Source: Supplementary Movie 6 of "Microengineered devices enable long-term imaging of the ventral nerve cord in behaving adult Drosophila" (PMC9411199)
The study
The authors build a soft implant that pushes thoracic organs aside, a transparent window that seals the thorax, and a stage for re-tethering flies, to image the VNC (the fly's counterpart of the spinal cord) in behaving animals.

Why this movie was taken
It tests the tools on a sparse, genetically identified pair of descending neurons, DNa01. One female, implanted 3 days after eclosion, expresses GCaMP6f (calcium sensor, brighter when calcium rises) and tdTomato (anatomical marker) in DNa01. Columns: the same fly at 1, 3 and 5 days post-implantation (dpi). Top: two-photon horizontal plane of the DNa01 axons (thoracic cervical connective in the caption, prothoracic neuromere in the Methods), 5.6 frames/s. Bottom: simultaneous side view of the tethered fly on a spherical treadmill, filmed at 80 frames/s. Colours are not stated; probably red is tdTomato and cyan GCaMP6f. The white patches are not identified. No scale bar or clock; playback speed not given.

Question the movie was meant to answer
Can the axons and their fluorescence be followed in one fly across sessions, and how does the signal relate to its behaviour?

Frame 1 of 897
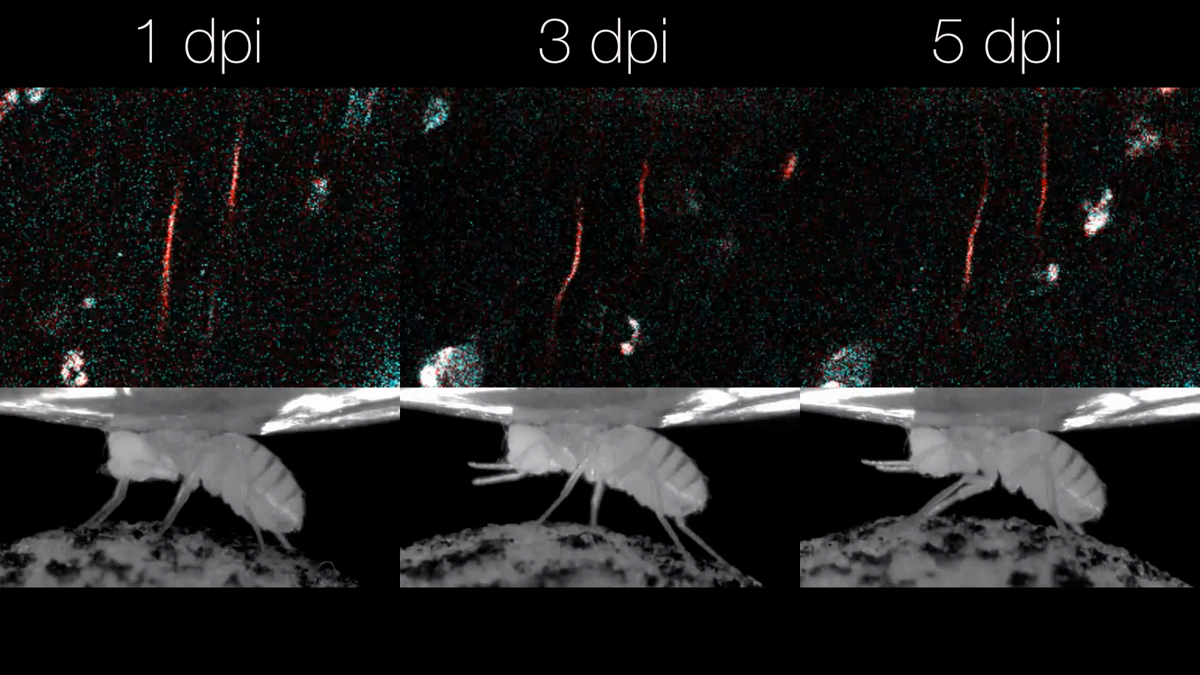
Two DNa01 neurons, one on each side, are carrying commands from brain to nerve cord. Their cell bodies sit in the brain, and each sends a single axon through the neck into the VNC, where it contacts leg-control circuits; other work links them to steering during walking. Spikes travelling down these axons should open voltage-gated calcium channels and brighten GCaMP6f, while tdTomato marks the axon regardless of activity and helps separate calcium changes from tissue movement. The test is whether the same two axons survive and keep reporting activity after the implant displaces the thoracic organs, as the fly moves freely on the ball.

Both axons are present at 1, 3 and 5 dpi, as two thin, roughly parallel processes with similar spacing, so neither has visibly been lost or fragmented. Their ends fade probably because they leave the optical plane. In all three sessions tdTomato dominates over GCaMP6f, suggesting low calcium, though one noisy frame sets no baseline. The fly stands with its forelegs on the ball at 1 dpi, but holds them forward off it at 3 and 5 dpi, perhaps during grooming. The patches bright in both channels do not resemble axons and may be autofluorescent tissue.

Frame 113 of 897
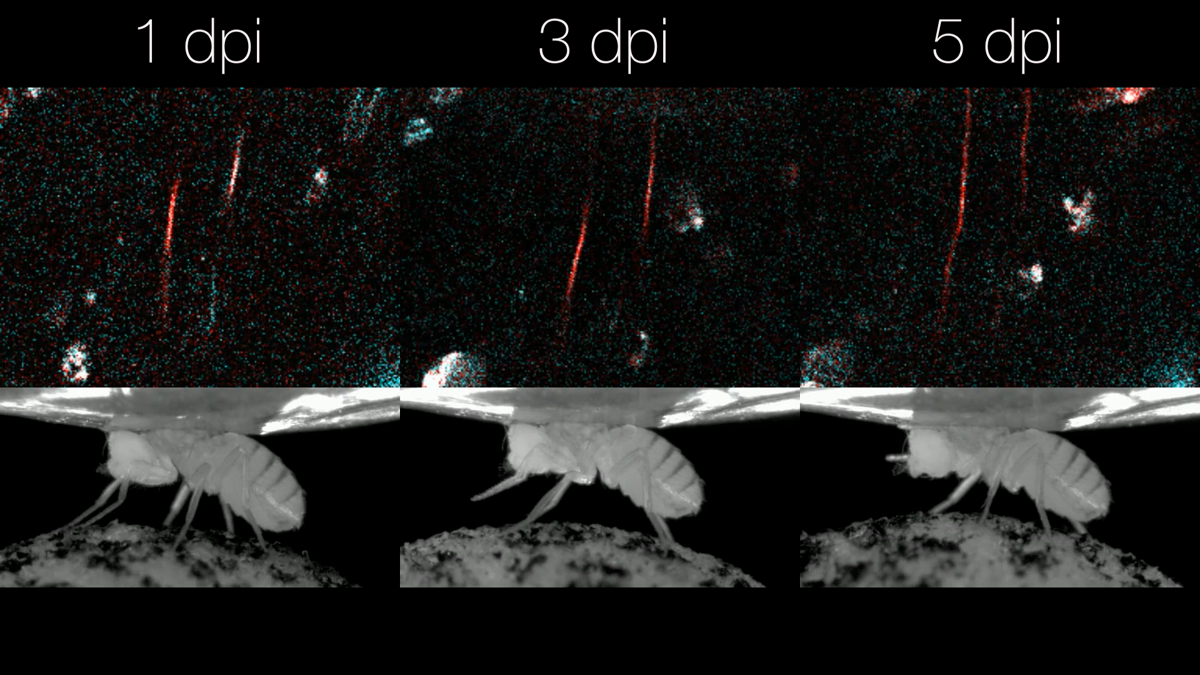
The two DNa01 neurons appear to be driven independently, since calcium rises on one side at a time. At 3 dpi, GCaMP6f in one axon climbs relative to tdTomato, partly falls, climbs again, and is back to a tdTomato-dominated state as the ball comes to rest, while its partner stays low. tdTomato stays bright through both rises, so the axon slipping out of focus explains them poorly. They probably reflect two short spike bursts during walking, and one-sided drive would suit a steering command, though turning cannot be read from the side.

At 1 dpi the fly stands motionless for most of the interval and both axons stay low. As the legs shift and the ball first turns, the axon on the opposite side of the image nearly doubles its GCaMP6f relative to tdTomato, so this neuron probably starts firing with walking. At 5 dpi the legs keep repositioning and the ball turns, without a lasting rise. The forelegs often reach forward separately, making my grooming suggestion less certain. Both axons shift and change visible length in the 3 and 5 dpi sessions, probably because movement displaces the cord through the optical plane.

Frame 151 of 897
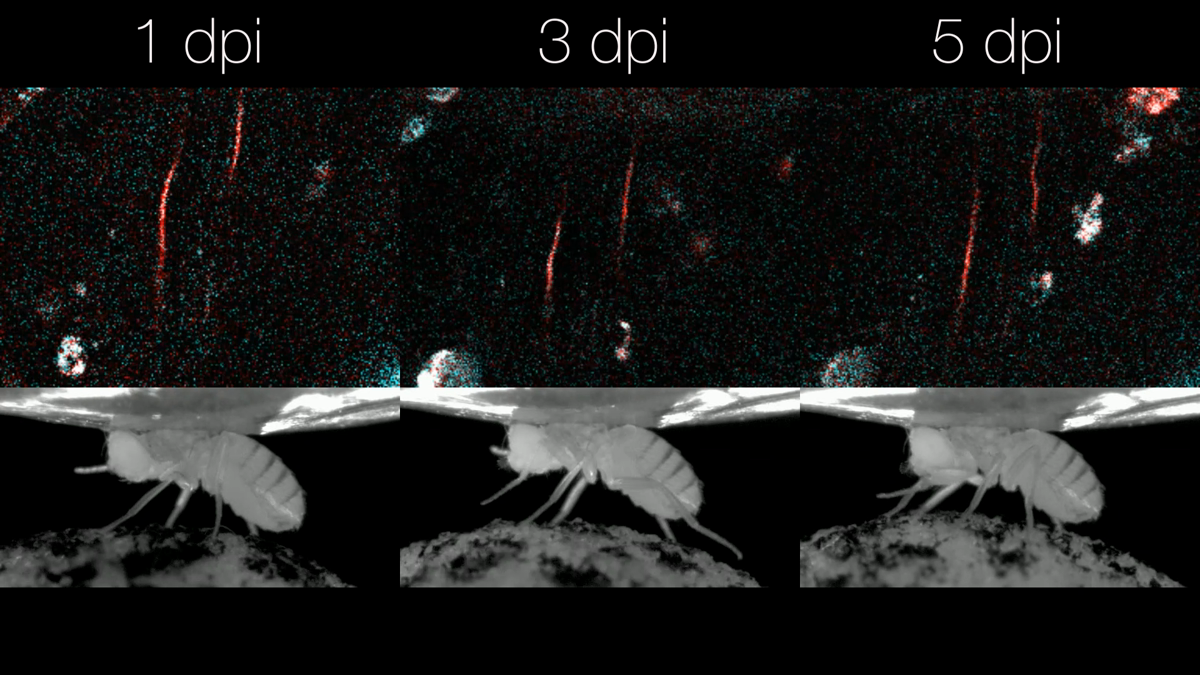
At 1 dpi, one DNa01 neuron stays strongly active while the fly walks, then quiets as it stops. GCaMP6f in the same axon as before climbs further, to more than twice its standing level relative to tdTomato, and falls within a few images as the ball slows, while the other axon remains tdTomato-dominated. The optical plane also shifts at the end, as a nearby bright patch fades, but tdTomato remains strong in the axon, so calcium probably did fall. A foreleg is still reaching then, so this neuron follows the walking bout better than movement of the forelegs, and a steering role remains possible.

At 3 dpi the ball is almost still while the forelegs come down, and both axons stay low. As the ball starts turning again and a hindleg stretches back, the axon that burst before gains a little GCaMP6f. At 5 dpi the forelegs reach and replant repeatedly with little GCaMP6f in either axon, so leg movement alone does not require strong DNa01 firing. Brief kinks in an axon at 1 dpi probably reflect cord movement during scanning, not structural damage.

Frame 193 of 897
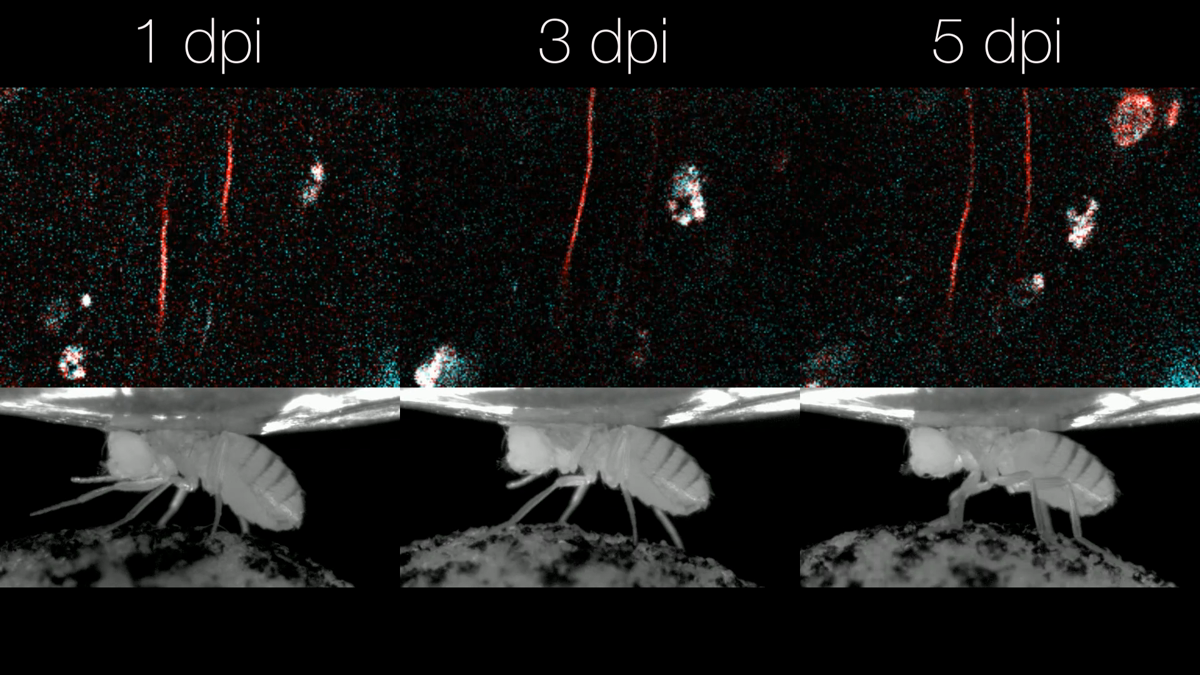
The fly's movements are shifting the nerve cord while one DNa01 neuron at 3 dpi probably fires a modest burst. As the ball turns, its axon nearly doubles its GCaMP6f relative to tdTomato midway and then returns to tdTomato-dominated; tdTomato stays bright through the rise and the partner stays low. Afterwards this axon grows longer in view while its partner fades almost completely and the patch beside the partner swells. The cord has therefore probably rolled or tilted through the optical plane, because a neuron would not degenerate this fast as surrounding tissue shifts too. With tdTomato lost, the partner's low GCaMP6f at the end cannot be read as silence.

At 5 dpi the fly brings its reaching forelegs down and plants them beneath the head. Over the same period both axons come into view over more of their length and a tdTomato-rich body slides in beside them, consistent with posture or muscle contraction displacing the cord. GCaMP6f stays low through this large leg change. At 1 dpi the forelegs reach repeatedly while the middle and hind legs stay planted and the ball hardly turns. Neither axon rises, so reaching without walking does not engage DNa01 strongly.

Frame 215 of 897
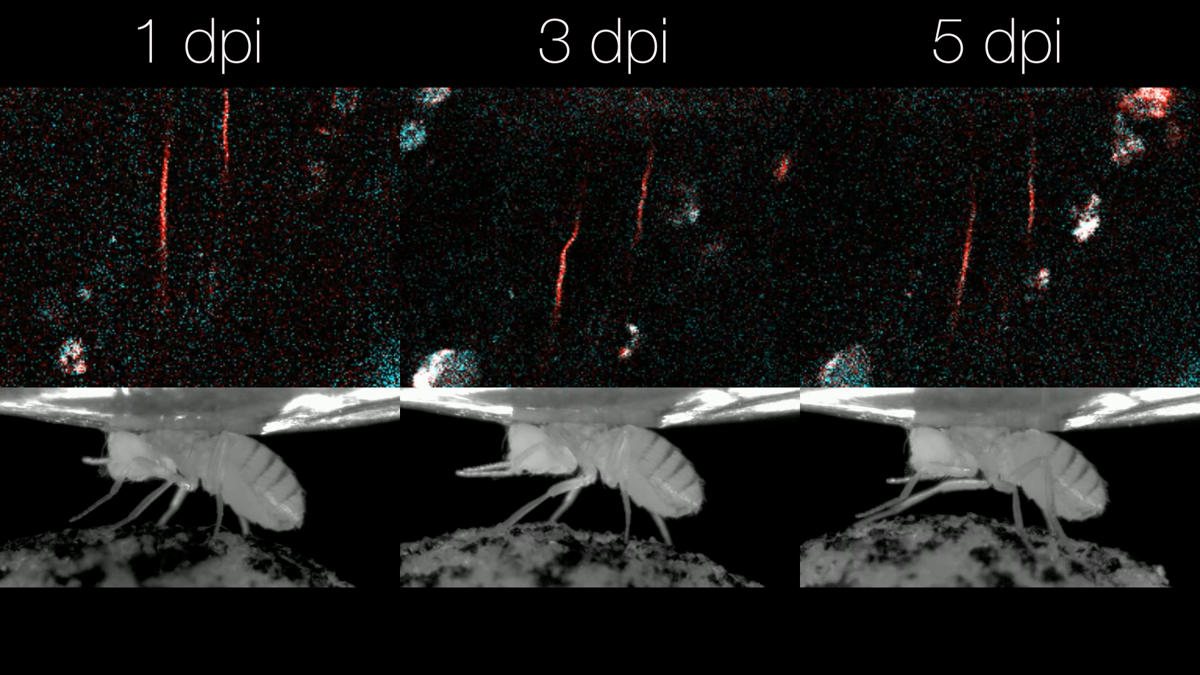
The nerve cord has moved back through the imaging plane, settling the question left at 3 dpi: the vanished DNa01 axon is intact. It reappears as both forelegs lift in front of the head, while the patch beside it fades and its partner shortens and kinks. Opposite changes in neighbouring tissue fit a tilting cord, probably displaced by leg or neck muscles. The returned axon is tdTomato-dominated, so its calcium is low now, though its state while out of view stays unknown.

At 1 dpi neither axon changes beyond its usual flicker as a raised foreleg comes down. The middle and hind legs stay planted and the ball hardly turns, so this is foreleg movement in a standing fly, and lifting a foreleg again brings no rise. At 5 dpi the fly steps from a tucked stance to forelegs stretched forward with the ball turning, and both axons stay mostly low. DNa01 is thus quiet here both in foreleg reaching and in at least some walking.

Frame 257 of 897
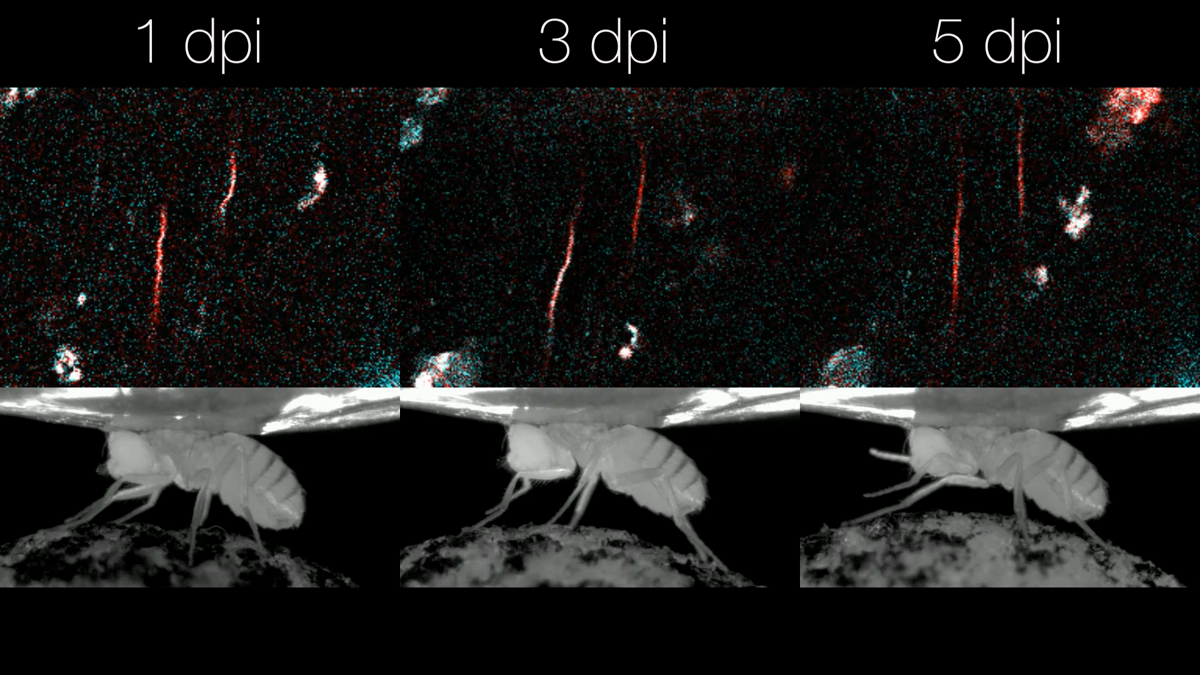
One DNa01 neuron at 3 dpi probably begins to fire as the fly leaves a brief pause. The fly lowers its raised forelegs, tucks them under the body, then stands with the ball almost at rest while both axons stay tdTomato-dominated. As the forelegs reach forward and the ball turns again, the previously kinked axon gains GCaMP6f relative to tdTomato, while its partner stays low. The cord shifts too, bringing a nearby patch back into view, but that patch was also in focus at the start, when this axon had less GCaMP6f. Focus alone is therefore a weak explanation, though the rise appears only at the very end and still has to persist.

At 1 dpi the same pattern appears. Both axons are low while only the forelegs move. When the ball starts turning, the axon that burst earlier in this session gains GCaMP6f steadily over several images, to about twice its standing level, while its partner stays low. It bends at the end, but the gain begins before the bend. At 5 dpi, one axon is modestly richer in GCaMP6f than at the start of the session's last posture change, without a clear burst during repeated foreleg reaching.

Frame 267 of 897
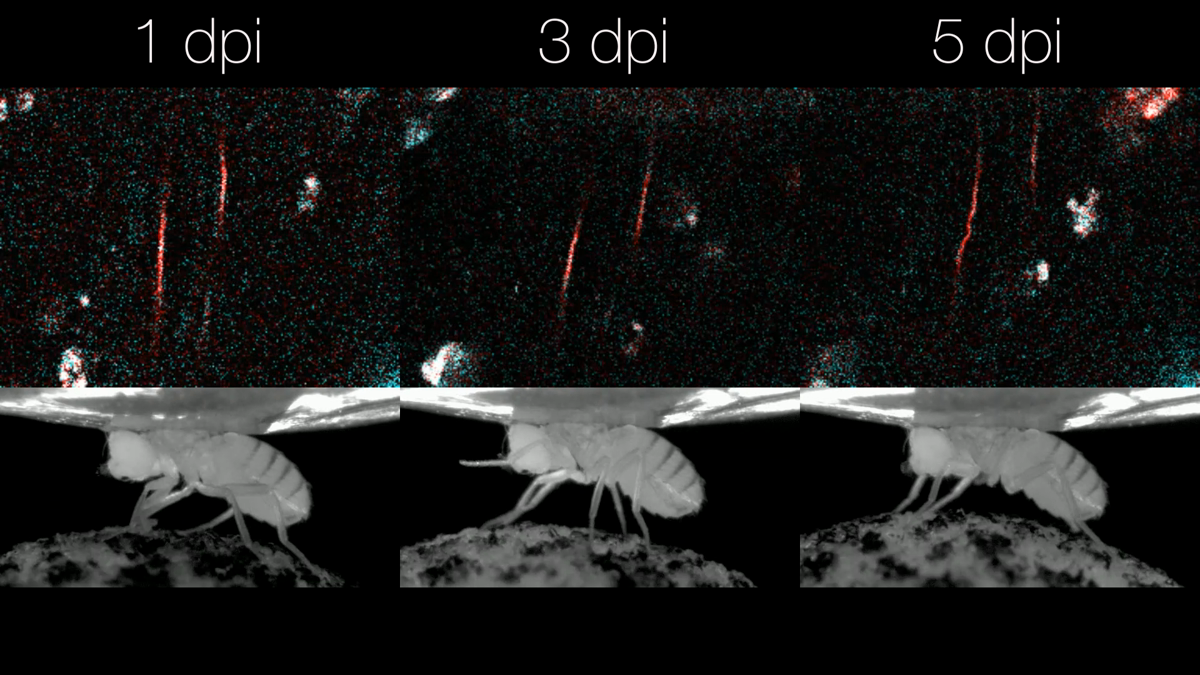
The DNa01 neuron that probably began firing at 3 dpi does not stay strongly active as the fly goes from standing to stepping. Its axon still carries some GCaMP6f as one foreleg swings up in front of the head, then looks more tdTomato-dominated once that foreleg stretches forward and the other legs have moved to new footholds on the ball. The partner stays low throughout. A short spike burst near movement onset, followed by calcium clearance, would fit. However, the axon also shortens and straightens while the hooked patch fades, so cord displacement may exaggerate the fall, and the earlier rise remains tentative.

At 1 dpi, the forelegs go from planted to tucked under the body as the ball keeps turning, and the bent axon straightens while losing most of its GCaMP6f gain; its partner looks marginally richer, too weakly to call a switch in activity. At 5 dpi, the fly lowers a raised foreleg and plants both without a clear calcium rise, although one axon becomes kinked, probably because the cord moves during scanning.

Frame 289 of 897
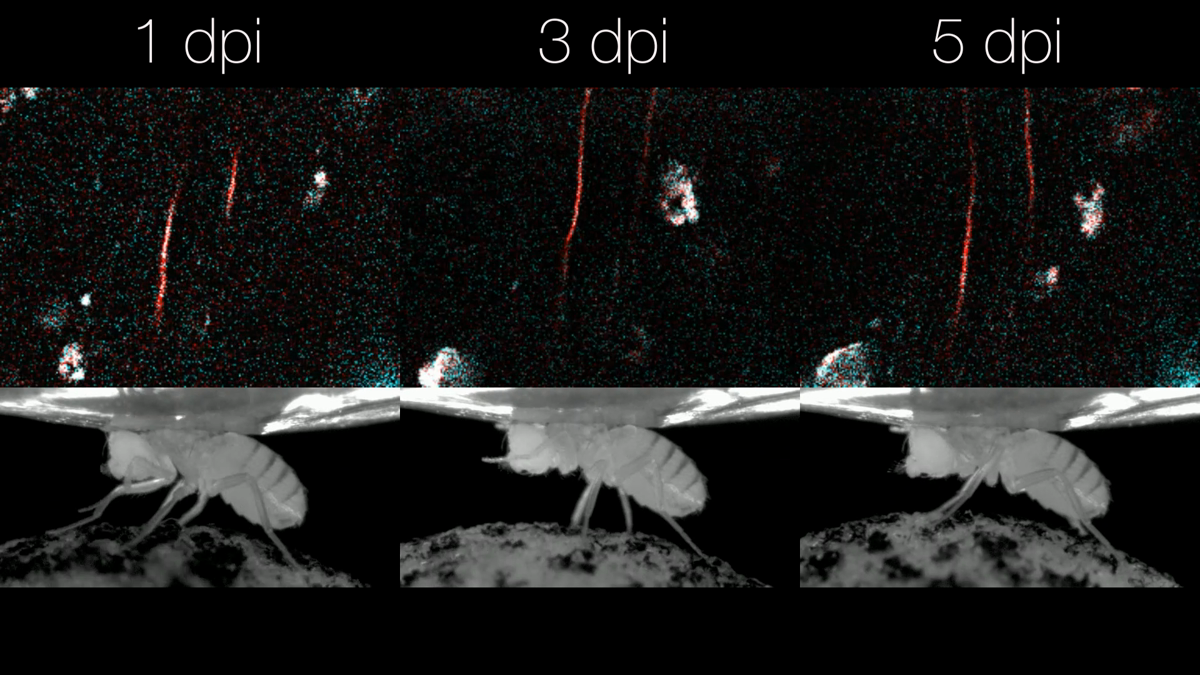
At 1 dpi the second DNa01 neuron now fires while the first stays low, so within one walking bout activity has passed from one side to the other. As the fly goes from tucked forelegs to reaching with the ball turning, this axon nearly doubles its GCaMP6f relative to tdTomato, then loses much of it as the forelegs are planted. The nearby patch keeps its brightness and tdTomato stays strong across the rise, so focus is a poor explanation. Sequential one-sided bursts would suit steering first one way and then the other, but turn direction cannot be read here.

The 3 dpi neuron that seemed to fire around movement onset has gone quiet. Mid-interval, the surrounding tissue returns close to its starting arrangement, yet this axon now shows less GCaMP6f relative to tdTomato, so a real calcium fall is more likely than focus alone. Then this axon lengthens in view, its partner nearly fades and the patch beside it swells, much as during the earlier tilt. That recurrence points to reversible displacement, probably by muscle contraction.

At 5 dpi, both axons stay low through repeated foreleg lifts. The kinked axon straightens, confirming that its bend was not damage, while the tdTomato-rich body slips out of plane, returns and fades again.

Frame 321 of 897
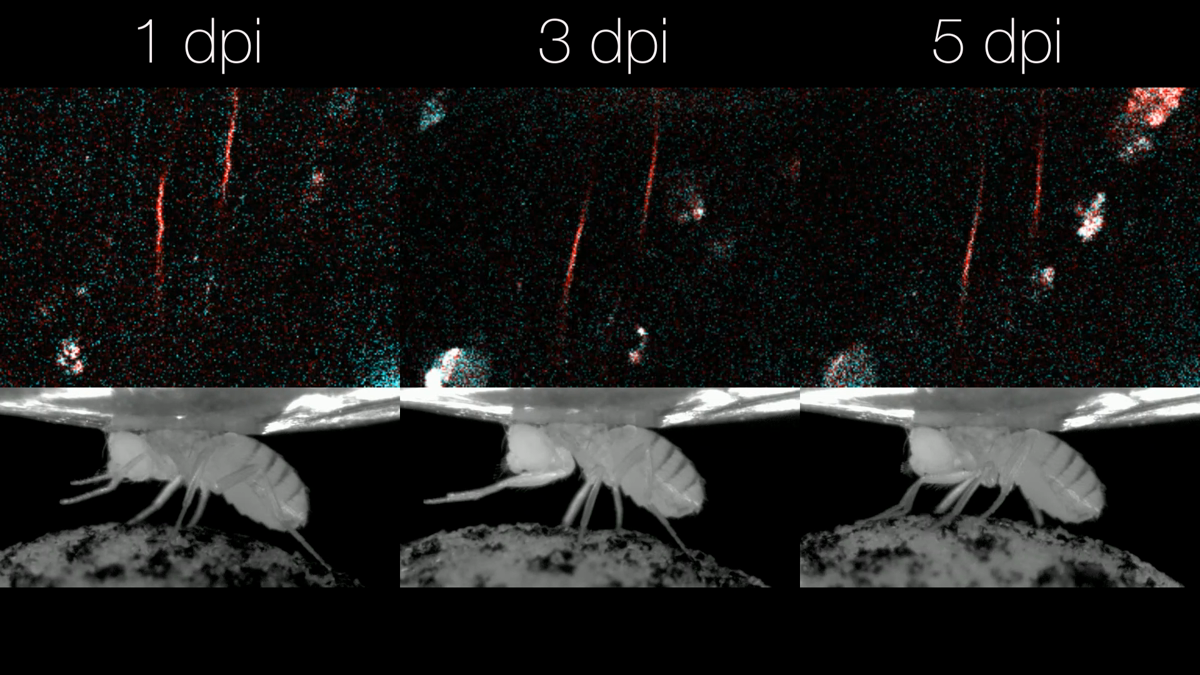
At 1 dpi the active side changes again, and then both DNa01 neurons quiet as the fly stops walking. With the ball turning, the axon that fired first in this session rises to nearly twice its usual GCaMP6f relative to tdTomato, while its partner is back to low. Its calcium falls as the ball comes to rest, a foreleg lifts to the head and a hindleg stays stretched back. tdTomato remains strong afterwards, so the fall is probably real.

One DNa01 neuron at 5 dpi may have fired a weak, brief burst while its partner stayed quiet. As the forelegs go from reaching to planted and the ball turns, this axon gains some GCaMP6f relative to tdTomato, then loses part of it while they remain down. The tdTomato-rich body slides back beside the axons before this rise and stays in view, so a plane shift alone is a less likely cause. The rise is small, and earlier plantings brought none.

At 3 dpi the cord reverses its tilt again while the forelegs are held up in front of the head and the ball barely turns: the nearly lost axon returns, its partner shortens, the patch beside the returning axon fades and the hooked patch brightens. Both axons stay tdTomato-dominated where readable, so lifting the forelegs does not require strong DNa01 activity.

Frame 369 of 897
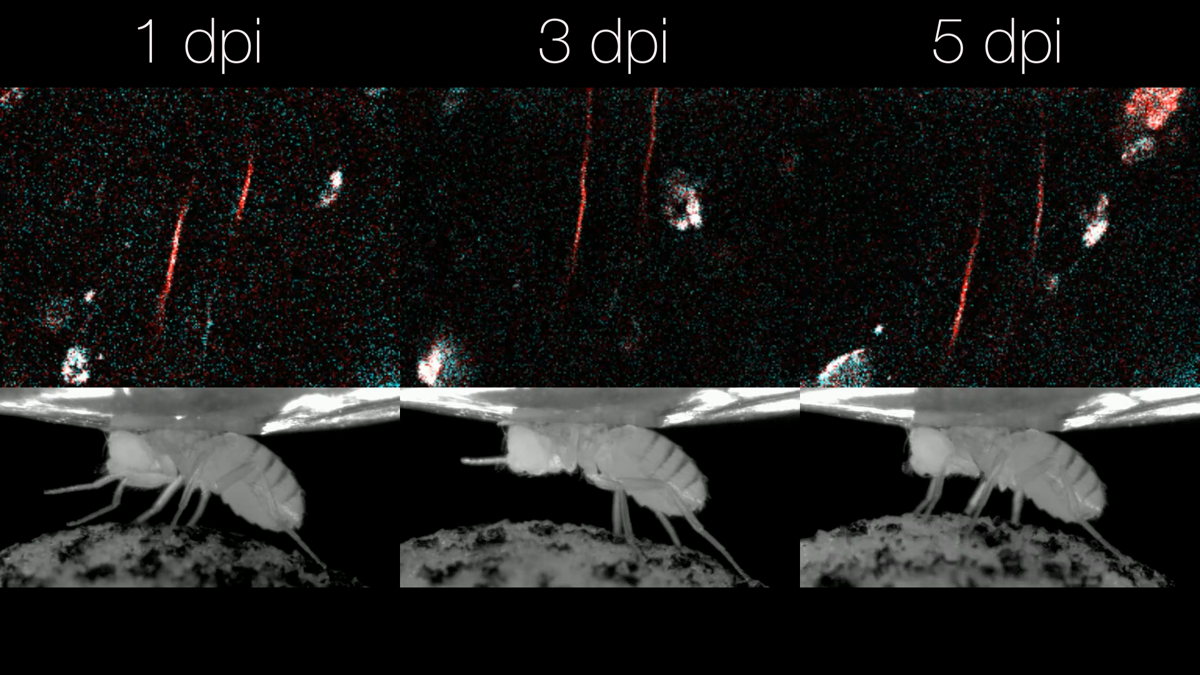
Both DNa01 neurons stay largely quiet at 3 dpi while the fly runs through a large change of posture. It lifts its forelegs beside the head, brings them down under the body, then thrusts them forward again with the other legs swept back, yet both axons remain tdTomato-dominated. As the forelegs lift, both axons kink the same way at about the same level, which fits the cord jerking sideways mid-scan. Later the hooked patch fades and the patch beside the partner brightens, but this time both axons stay in view, so low calcium can be read on both sides.

At 1 dpi the ball is almost at rest and only the forelegs move. One axon nearly leaves the plane during foreleg lifting and then returns, again indicating reversible displacement, with no clear calcium rise. At 5 dpi, the possible weak burst does not persist: that axon becomes more tdTomato-dominated as the legs fold, reach and replant. Its partner meanwhile becomes modestly richer in GCaMP6f and stays so over the second half, while the ball turns; this looks like weak sustained activity more than a burst.

